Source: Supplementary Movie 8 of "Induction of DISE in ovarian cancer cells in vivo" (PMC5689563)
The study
The authors use small interfering RNAs (siRNAs) with sequences taken from the CD95 ligand (CD95L) gene in human ovarian cancer cells, and test what they do to a fluorescent reporter and to the cells.

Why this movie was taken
It is one of four combinations of two sensors and two siRNAs. HeyA8 ovarian cancer cells stably express Venus (green) linked to a short CD95L-derived sequence whose siL3 target site is mutated at 6 positions (siL3MUT sensor). They were transfected with siL3, which matches the unmutated site (10 nM in the matching figure). Green reports Venus level; grey is phase contrast. Confluency is used as a surrogate for viability. Single panel, IncuCyte live imaging, 10x objective; the printed clock runs from day 0 to day 6 over 26 frames. Field 0.67 x 0.67 mm, scale bar 100 µm.

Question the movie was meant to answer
Over six days, what happens to green fluorescence, cell shape and the area covered by cells when siRNA and sensor site do not match?

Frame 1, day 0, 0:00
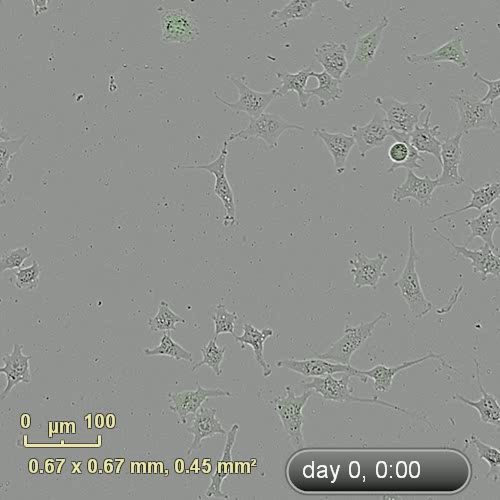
These HeyA8 ovarian cancer cells carry a Venus transcript with a CD95L-derived site, which makes Venus a readout of RNA interference. An siRNA guide strand loads into an Argonaute protein (the core of RISC), and close pairing lets Argonaute2 cut the transcript. Here six mutations should prevent siL3 from pairing well enough to cut, so Venus should be largely spared. The guide can still act on other RNAs: in related work, CD95L-derived siRNAs kill cancer cells, apparently by seed pairing that represses survival genes [PMC5655136]. The mismatch therefore tests whether harm to the cells can occur without sensor silencing.

At time zero the population is sparse and mostly healthy-looking. About forty-five cells adhere to a largely bare substrate, flattened and polygonal or spindle-shaped, many with long protrusions and some touching in small groups, as expected of a motile, mesenchymal-like line with ample room to divide. One rounded, refractile cell among its spread neighbours could be in mitosis, loosely attached or dying; one frame cannot tell. Venus is faint and uneven, clear in only a few cells, probably reflecting differences in sensor expression between cells. It provides a low baseline, and neither silencing nor toxicity can be judged yet.

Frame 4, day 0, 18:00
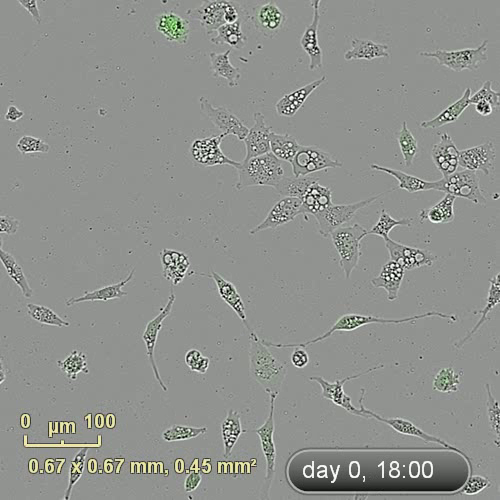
The cells are filling with large vesicles within hours, an early stress response that precedes any clear loss of cells. Small bright vesicles appear in some cells by 6 h; by 12 h many cells hold several large ones, and at 18 h a few contain very large vacuoles, so probably the vesicles swell or fuse. Phase contrast alone cannot identify them, but swollen endosomes or macropinosomes are likely. Cells given the non-toxic siL3MUT in the companion movies vacuolate just as much by 12 h, so the trigger is probably transfection, perhaps uptake of lipid complexes, and not siL3 itself.

Most cells remain attached, and many are narrower or spindle-shaped, while a few have become rounded and lumpy, suggesting injury. One smooth round cell at 6 h, still tied to the substrate by thin fibres, looks mitotic, and a rough count rises from about 45 to the low fifties; some cells may therefore still complete a division, though others may have crossed the field edge. Venus persists and is brighter in a few cells, mostly compact ones where thickness may concentrate the signal. In the companion where this same sensor meets its matching siRNA, Venus has almost vanished by 18 h, so its persistence here already argues against general silencing.

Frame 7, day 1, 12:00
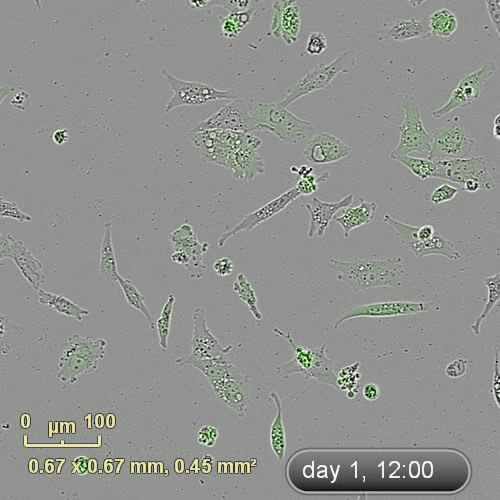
The cells now diverge: many clear their vacuoles and spread again, while others die. The cells crowded with large vesicles at 18 h mostly hold fewer, smaller ones by day 1, 12:00, and several have become broad and flat, although one keeps a single giant vacuole. Vacuolation was therefore largely reversible, not a commitment to death. Cells given non-toxic siL3MUT in the companion movies clear theirs over the same hours, which fits a transient response to transfection, perhaps with vesicle contents recycled or degraded.

Meanwhile, some cells round up, bleb and break into clustered, refractile bodies, which resembles apoptosis. Small rounded bodies also lie on or inside spread cells; engulfment is possible but unproven. Attached cells fall from the low fifties at 18 h to about 45 at 36 h, so loss now outpaces division. Similar fragments appear with siL3MUT, so this early death need not all come from siL3.

Venus rises even in thin, spread cells, so compaction alone cannot explain it, and the mismatched sensor shows no obvious silencing. Slower dilution by division may help, but Venus also rises in a mismatched companion given siL3MUT, so the increase does not require siL3.

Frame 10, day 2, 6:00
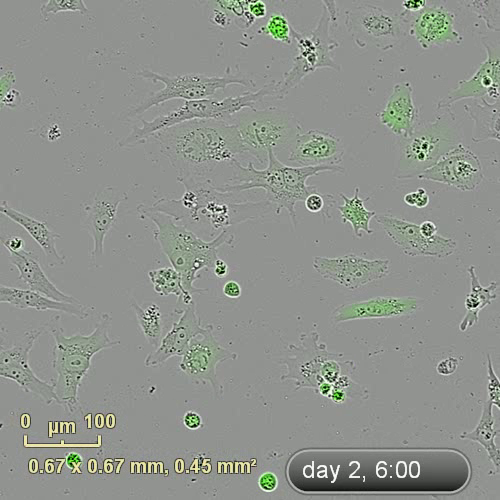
The surviving cells enlarge and flatten while others continue to die, so covered area rises without a clear rise in attached cell number. Cells that were compact or spindle-shaped at 36 h now have broad, thin sheets and spiky margins. Probably they keep growing while division is slowed, a plausible sign of cell-cycle delay, although re-spreading after transfection stress would also contribute. Confluency may therefore overestimate how well the population is doing.

Blebbing proves partly reversible: a lumpy, blebbing cell at 36 h appears to have become a large, spread one, so blebbing alone was weaker evidence for apoptosis than my earlier note implied. Some slender cells instead shrink into smooth spheres, either dying or in mitosis. Fragment clusters remain on spread neighbours, consistent with adhesion or engulfment.

Venus persists in flat cells, so the mismatched sensor still shows no general silencing; its brightness in rounded cells and fragments probably reflects compaction.

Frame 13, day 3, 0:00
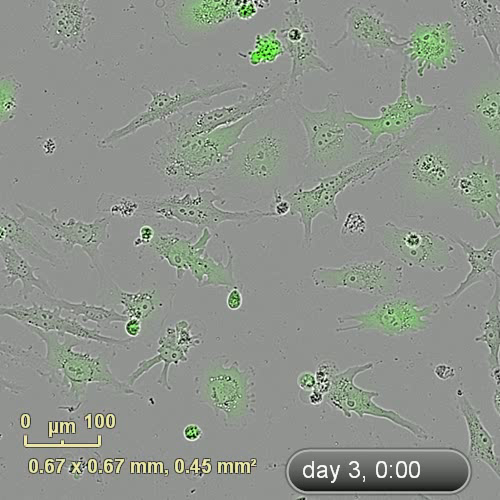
The survivors keep spreading and migrating but still do not clearly multiply, so prolonged division delay alongside death looks more likely than simple recovery. In companion movies, cells given the non-toxic siL3MUT have already covered most of the field by now, so this delay follows siL3 and not transfection itself. A Venus-bright spindle cell broadens into a flat, spiky sheet, and other large cells hold a thin skirt around a vesicle-rich centre. Rounded cells seen at day 2, 6:00 remain round 18 h later, far longer than normal mitosis, so most are probably dead or dying, though mitotic arrest is possible.

The fragment cluster lying over one spread cell shifts to its edge as that cell elongates away, favouring adhesion over engulfment there. One of its bodies loses Venus, and a compact, Venus-bright stellate cell is apparently replaced within 6 h by a granular, Venus-negative remnant with a pale halo. Membrane rupture releasing Venus would explain both; silencing is unlikely to, because Venus took 18 h or longer to fade where siRNA and sensor matched, and intact neighbours still carry it.

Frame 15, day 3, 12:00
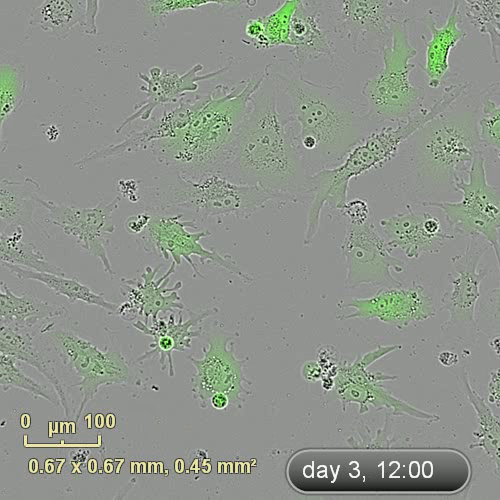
The survivors repeatedly retract and re-spread, so a contracted shape here often reflects reversible stress or motility rather than death. A Venus-positive stellate cell pulls into a spiky body by day 3, 6:00 and is broad again six hours later; a flat cell below it does much the same. Actomyosin contraction with patchy adhesion release would explain this. The very bright, lobed cell stays compact at 6:00, then spreads with its Venus retained, so its membrane had remained intact and silencing is still not evident.

The persistently round cells do not recover, which supports death over mitotic arrest. Two Venus-bright bodies beside spread cells appear to become granular, Venus-poor debris, probably through late membrane rupture. Others become attached to survivors and move with them; uptake remains unproven.

Attached cells still show no clear increase. One spindle cell seems to contain two nuclei, possibly from failed cytokinesis, although overlapping cells are an alternative.

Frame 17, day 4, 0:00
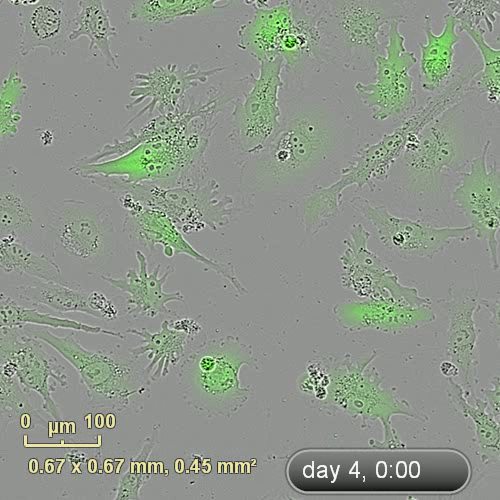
The survivors keep reorganising their adhesions and polarity, yet the population still fails to fill the abundant bare substrate. The Venus-bright cell in the overlapping group draws in its upper end and extends a tapered front on the opposite side, while its triangular neighbour detaches its broad base and becomes a narrower cell farther up. Such turnover needs working actomyosin and energy supply, so these cells are impaired in proliferation more than in movement. Some appear to hold paired nuclei, which would fit growth with failed cytokinesis, though overlap and prominent nucleoli complicate the count.

Uptake of dead material now looks more plausible. A dark body at one flat cell's margin lies beside its nucleus by day 3, 18:00, near a cluster of vesicles, and stays there. A Venus-bright body sits just outside another cell, then over its centre six hours later; surface transport could look similar.

Venus remains strong in spread cells, so the mismatched sensor still escapes obvious silencing.

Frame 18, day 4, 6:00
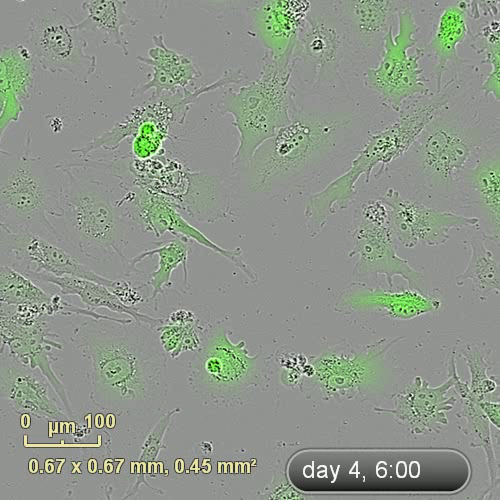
Death continues among well-spread survivors late in the course, so four days of survival has not made these cells safe. The Venus-bright triangular cell, flat and polarised six hours ago, has contracted into a dense, lobed body, probably through loss of adhesion and strong cortical contraction. Venus is retained, so its membrane is probably intact, and earlier cells re-spread from this state; its fate is open. Its vesicle-rich neighbour survives just above, stretched by a long extension. A clump of refractile bodies has gathered between the lobed body and the flat cell beneath; debris that lay on that flat cell's edge is gone, so part of the clump may be old debris dragged inward, though a newly fragmented cell could be hidden in it. A small stellate cell also compacts.

Other cells still migrate: one bright oval cell shifts its body to one end, leaving a thin tail. One flat cell that held a compact body near its nucleus now shows a looser granular cluster there, as digestion of engulfed material could produce, though surface debris breaking up would look similar. A second flat cell keeps its dark body compact beside a vesicle cluster. Elsewhere, a fragment cluster remains outside its neighbour, so uptake is not universal. Venus persists broadly, so dying here does not require sensor silencing.

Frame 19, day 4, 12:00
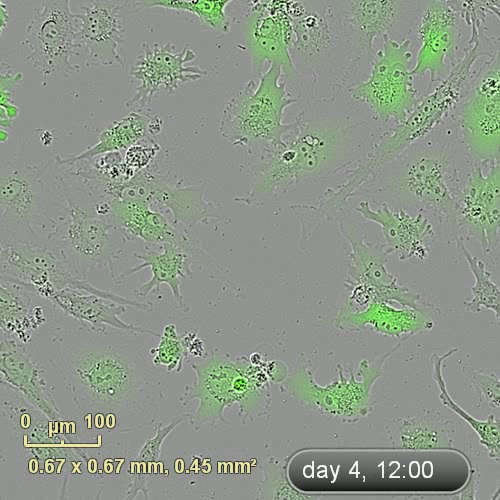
One cell's open fate is settled: the Venus-bright lobed cell that contracted by day 4, 6:00 did not re-spread. A granular, Venus-poor clump now lies at its position, so it probably died and released Venus through late membrane rupture. The vesicle-rich cell beside it, by contrast, withdraws its long extension and persists as a Venus-positive spindle carrying only about a fifth as much Venus as the lost cell did.

Survivors keep remodelling their adhesions. Another cell pulls in its long tail, leaving only faint traces on the substrate, while a broad cell develops a concave edge with thin projections, as local actomyosin retraction between persisting adhesions would produce.

Dead fragments change neighbours: a cluster once touching that cell now sits against the advancing flat cell on its other side, favouring surface adhesion. The same flat cell still carries an intact, Venus-bright body near its centre, so digestion there remains unproven. My earlier digestion reading weakens too, because the looser granular cluster near one nucleus has its likely counterpart at that cell's edge, while the compact body in the second flat cell is unchanged.

Cell number still shows no clear rise, and Venus remains widespread.

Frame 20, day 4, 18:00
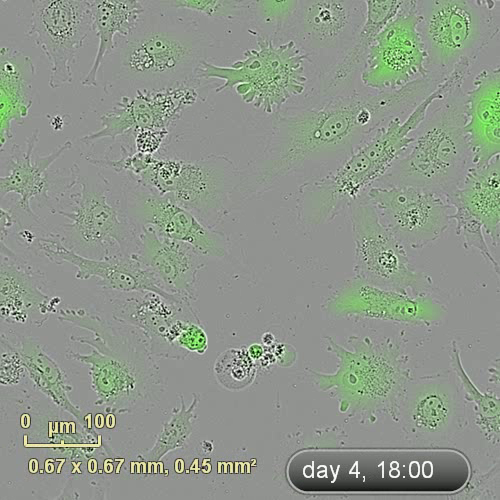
A flat, Venus-positive survivor has now died by swelling. Its broad sheet is gone, and where it lay, beside the old fragment cluster, sits a pale balloon holding granular remains with almost no Venus. Loss of osmotic control, then leakage of Venus through a permeable membrane, would explain this. Whether the lysis was primary or followed apoptosis is hidden in the six-hour gap. The Venus-bright body that this cell carried now appears intact and smooth outside the balloon, which favours surface attachment over digestion, though release from a ruptured cell is possible.

Other cells recover their spread. The cell with the concave edge fills it in and becomes broad and spiky, and the bright cell in the overlapping pair elongates, its Venus looking dimmer probably because it has thinned. The debris at its neighbour's margin is gone, and a granular cluster now overlies that neighbour's centre: possible uptake, or surface transport.

Venus persists in the living cells, so its loss in the balloon reflects lysis better than silencing.

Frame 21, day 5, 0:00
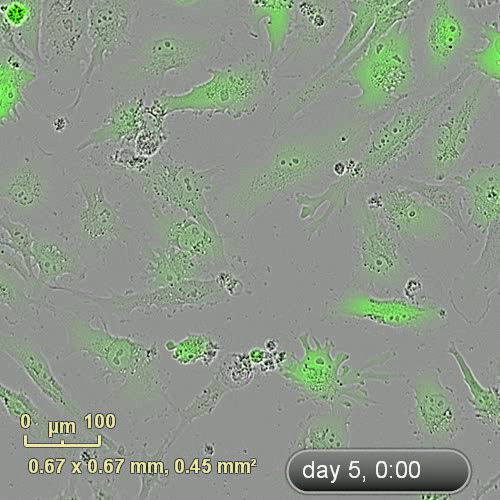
Survivors are shedding dead debris as they move, which points to surface attachment more than uptake. Three granular clusters that lay close to nuclei have their likely counterparts at or beyond cell margins: one beside the rear of the elongated cell, two beside the flat cells below it. The refractile body on the neighbouring flat cell has also moved to that rear. Cortical flow or adhesion to passing cells could carry surface debris this way; expulsion after uptake is less likely. My earlier uptake and digestion readings therefore weaken further.

The elongated cell broadens with two abutting nuclei still together, strengthening the case for binucleation, though not failed cytokinesis as its cause. The scalloped cell becomes smooth-edged and polarised. The broad spiky cell contracts, leaving retraction fibres, and its Venus brightens, probably through thickening.

The swollen balloon collapses into granular debris, confirming death. Venus persists in living cells, while bare substrate remains.

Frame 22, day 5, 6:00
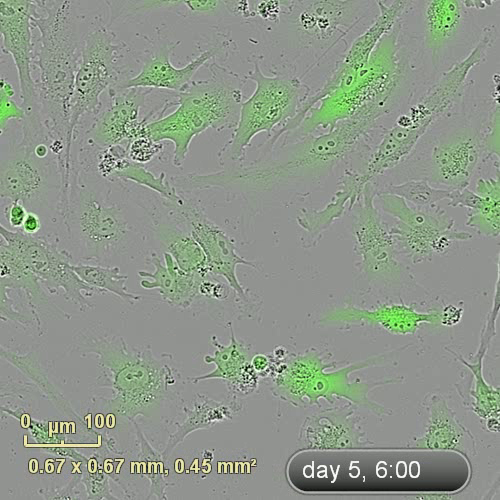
The survivors continue to contract and re-spread, so five days after transfection their motility machinery still works although proliferation has not clearly resumed. One very flat cell narrows into a two-armed body and its Venus brightens, consistent with thickening. A polarised, Venus-positive cell now occupies ground that was bare, probably having migrated in from beside the debris above. A compact, lobed cell seems to have re-spread beside the collapsed remnant.

Debris is not simply being shed: the refractile body and granular cluster at the diagonal cell's lower end now appear to lie over its other end, above the nuclei, which surface transport could explain without uptake. Two smooth, Venus-bright spheres newly sit together; they may be recent daughters or dying cells.

The diagonal cell keeps two nuclei pressed together, each with its own outline and several nucleoli, and they stay together as it moves, so binucleation is now well supported. Failed cytokinesis is a likely route, though fusion would look the same. Venus persists across living cells, still arguing against obvious sensor silencing.

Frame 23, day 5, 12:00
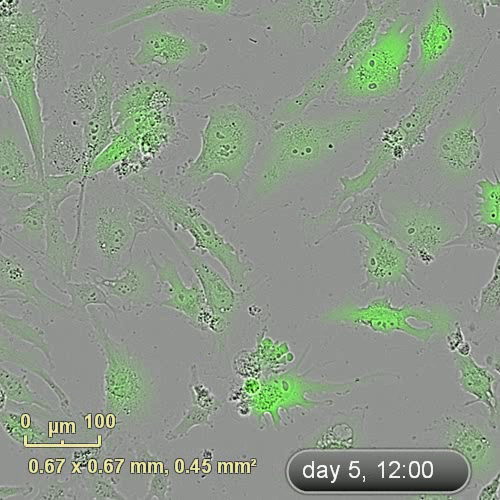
A small Venus-positive stellate cell is now in acute cortical stress: its thin arms are gone and smooth lobes bulge from its body, as happens when pressure pushes membrane off a weakened actomyosin cortex. Venus is retained, so its membrane is probably intact, and earlier blebbing cells recovered, so its fate is open. The large bright cell beside it still anchors a bright sphere and debris at its rear, which stay outside as it shifts.

Survivors keep remodelling. The brightest cell separates from its elongated partner and broadens, while the Venus-bright spindle leaves its debris behind and spreads thin arms around a bare gap. The very flat cell widens around two compact nucleoli, supporting one enlarged nucleus.

The paired spheres are gone, and thin, spread cells occupy that area. Re-spreading daughters would fit, suggesting occasional division, but migration or lysis could also explain this. Venus persists widely, so this new stress again appears without general sensor silencing.

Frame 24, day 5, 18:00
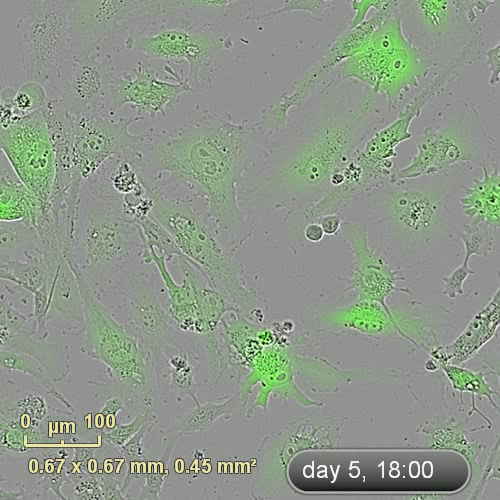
The surviving cells again recover from severe contraction, while a few show signs of division or lysis. The stellate cell that was blebbing no longer forms a lobed mass; a dim Venus-positive cell now spreads nearby beside a granular, Venus-bright body. It may have re-spread, but the bright body could be either its fragment or the sphere the neighbouring bright cell carried, so its fate stays open. The crowded, debris-laden cell group above has opened out: a spiky, spread cell lies nearby, and two debris clusters are left behind, again favouring surface attachment over uptake.

The giant-vacuole cell has flattened widely and now holds several smaller vesicles, so vacuole contents can still be redistributed or cleared late on. Two smooth, Venus-poor spheres replace a thin, dim cell; that pairing suggests division, though death is possible. A new pale balloon with granular contents beside the broadening cell at the far side suggests lysis. Venus persists in spread cells, without obvious sensor silencing.

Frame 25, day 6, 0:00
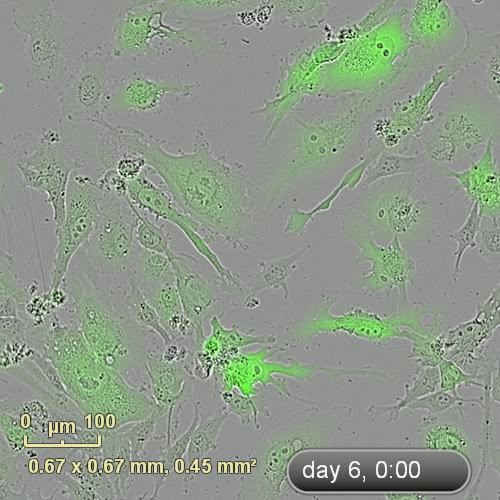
Cell number finally edges upward, and a few cells are probably dividing again, while most survivors remain enlarged and the population still leaves bare substrate. A rough count of attached cells reaches the mid-fifties, against the low forties at day 5, 6:00, although some have entered across the edges. The two smooth, Venus-poor spheres are gone, and two small, similarly dim spread cells now lie on either side of their former position. This favours re-spreading daughters over death, though a six-hour gap cannot prove lineage. Such cells may have received or retained less siRNA.

Survivors still remodel: the broad diagonal cell narrows into a spindle, and the spiky round cell extends arms. A dark-bodied debris cluster travels with the migrating cell beside it, again supporting surface adhesion. The Venus-bright triangular cell and its adjoining balloon can no longer be identified, leaving their fates unclear.

Over six days, Venus rises and persists in spread cells, consistent with the mismatched sensor escaping strong silencing. In the companion movies siL3MUT-treated cells fill the field, so the failure to multiply here follows siL3, while the early vacuolation does not. Growth arrest, enlargement and late death therefore do not require sensor loss. Covered area overstates recovery because individual cells became so large.

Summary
SiL3 can load into Argonaute and cut well-paired RNA, but six mutations in the sensor site should spare Venus while leaving siL3 free to act on other transcripts. HeyA8 cells began as about forty-five small, dim, spread cells. Large vesicles filled many of them by 12–18 h, and most had cleared by day 1, 12:00, exactly as in companion movies with the non-toxic siL3MUT. Attached cells rose slightly by 18 h, then fell to about 45 and stayed near 40 until day 5, as some blebbed, fragmented or became persistently round. Survivors enlarged and flattened; covered area rose about threefold by day 4, 18:00, from roughly 20% to 60%, without more cells. Their actomyosin and adhesions kept working: cells contracted, re-spread and migrated to the end. Late death continued, with a contracted cell becoming Venus-poor debris by day 4, 12:00 and a flat cell swelling into a pale balloon by day 4, 18:00. Venus rose and persisted in living cells. A late increase to the mid-fifties by day 6, with small dim cells, suggests renewed division.

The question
Read with its companions, this movie largely answers the question. Venus is not obviously silenced: it is faint at day 0, brighter in many spread cells by day 3, and widespread at day 6. The same sensor given its matching siRNA lost almost all Venus by 18 h, so the reporter could have shown silencing. Yet siL3 stops the population expanding: siL3MUT-treated cells with either sensor fill the field, while here bare substrate remains and the gain in area comes mainly from larger cells, so confluency overstates recovery. Sensor cleavage and toxicity therefore separate: each siRNA silences only its matching sensor, and siL3 blocks growth with both. These are single fields, and differing baselines leave weak silencing of the mismatched sensor possible. The movies do not show which RNAs are hit, but siL3 stayed toxic in cells whose own CD95L site was deleted [PMC5655136], pointing to other, probably seed-matched, survival transcripts.

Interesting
Many survivors become several times larger, with prominent nuclei and nucleoli, and at least one holds two abutting nuclei. The enlargement recurs with siL3 in the matched-sensor line, whereas siL3MUT-treated cells mostly stay slender and pack together. Growth may continue while the cell cycle stalls, producing senescent-like or polyploid cells. I am confident of enlargement but not of its cause; test with a nuclear label, DNA content, EdU and senescence markers.

Early vacuolation is a transfection response: it appears with both siRNAs and reverses in most cells. Its identity is open, perhaps endosomal or macropinocytic swelling; test with dextran uptake, LAMP1 labelling and lipid-only treatment.

By day 6, small, Venus-dim cells lie among large, brighter ones. They may have received less siL3 and resumed division. Dilution of Venus alone cannot explain the contrast, because siL3MUT-treated cells brighten while multiplying and also vary widely, and some small cells may have migrated in. Fluorescent siRNA, more frequent imaging with lineage tracking and a second, constitutive reporter could test it.

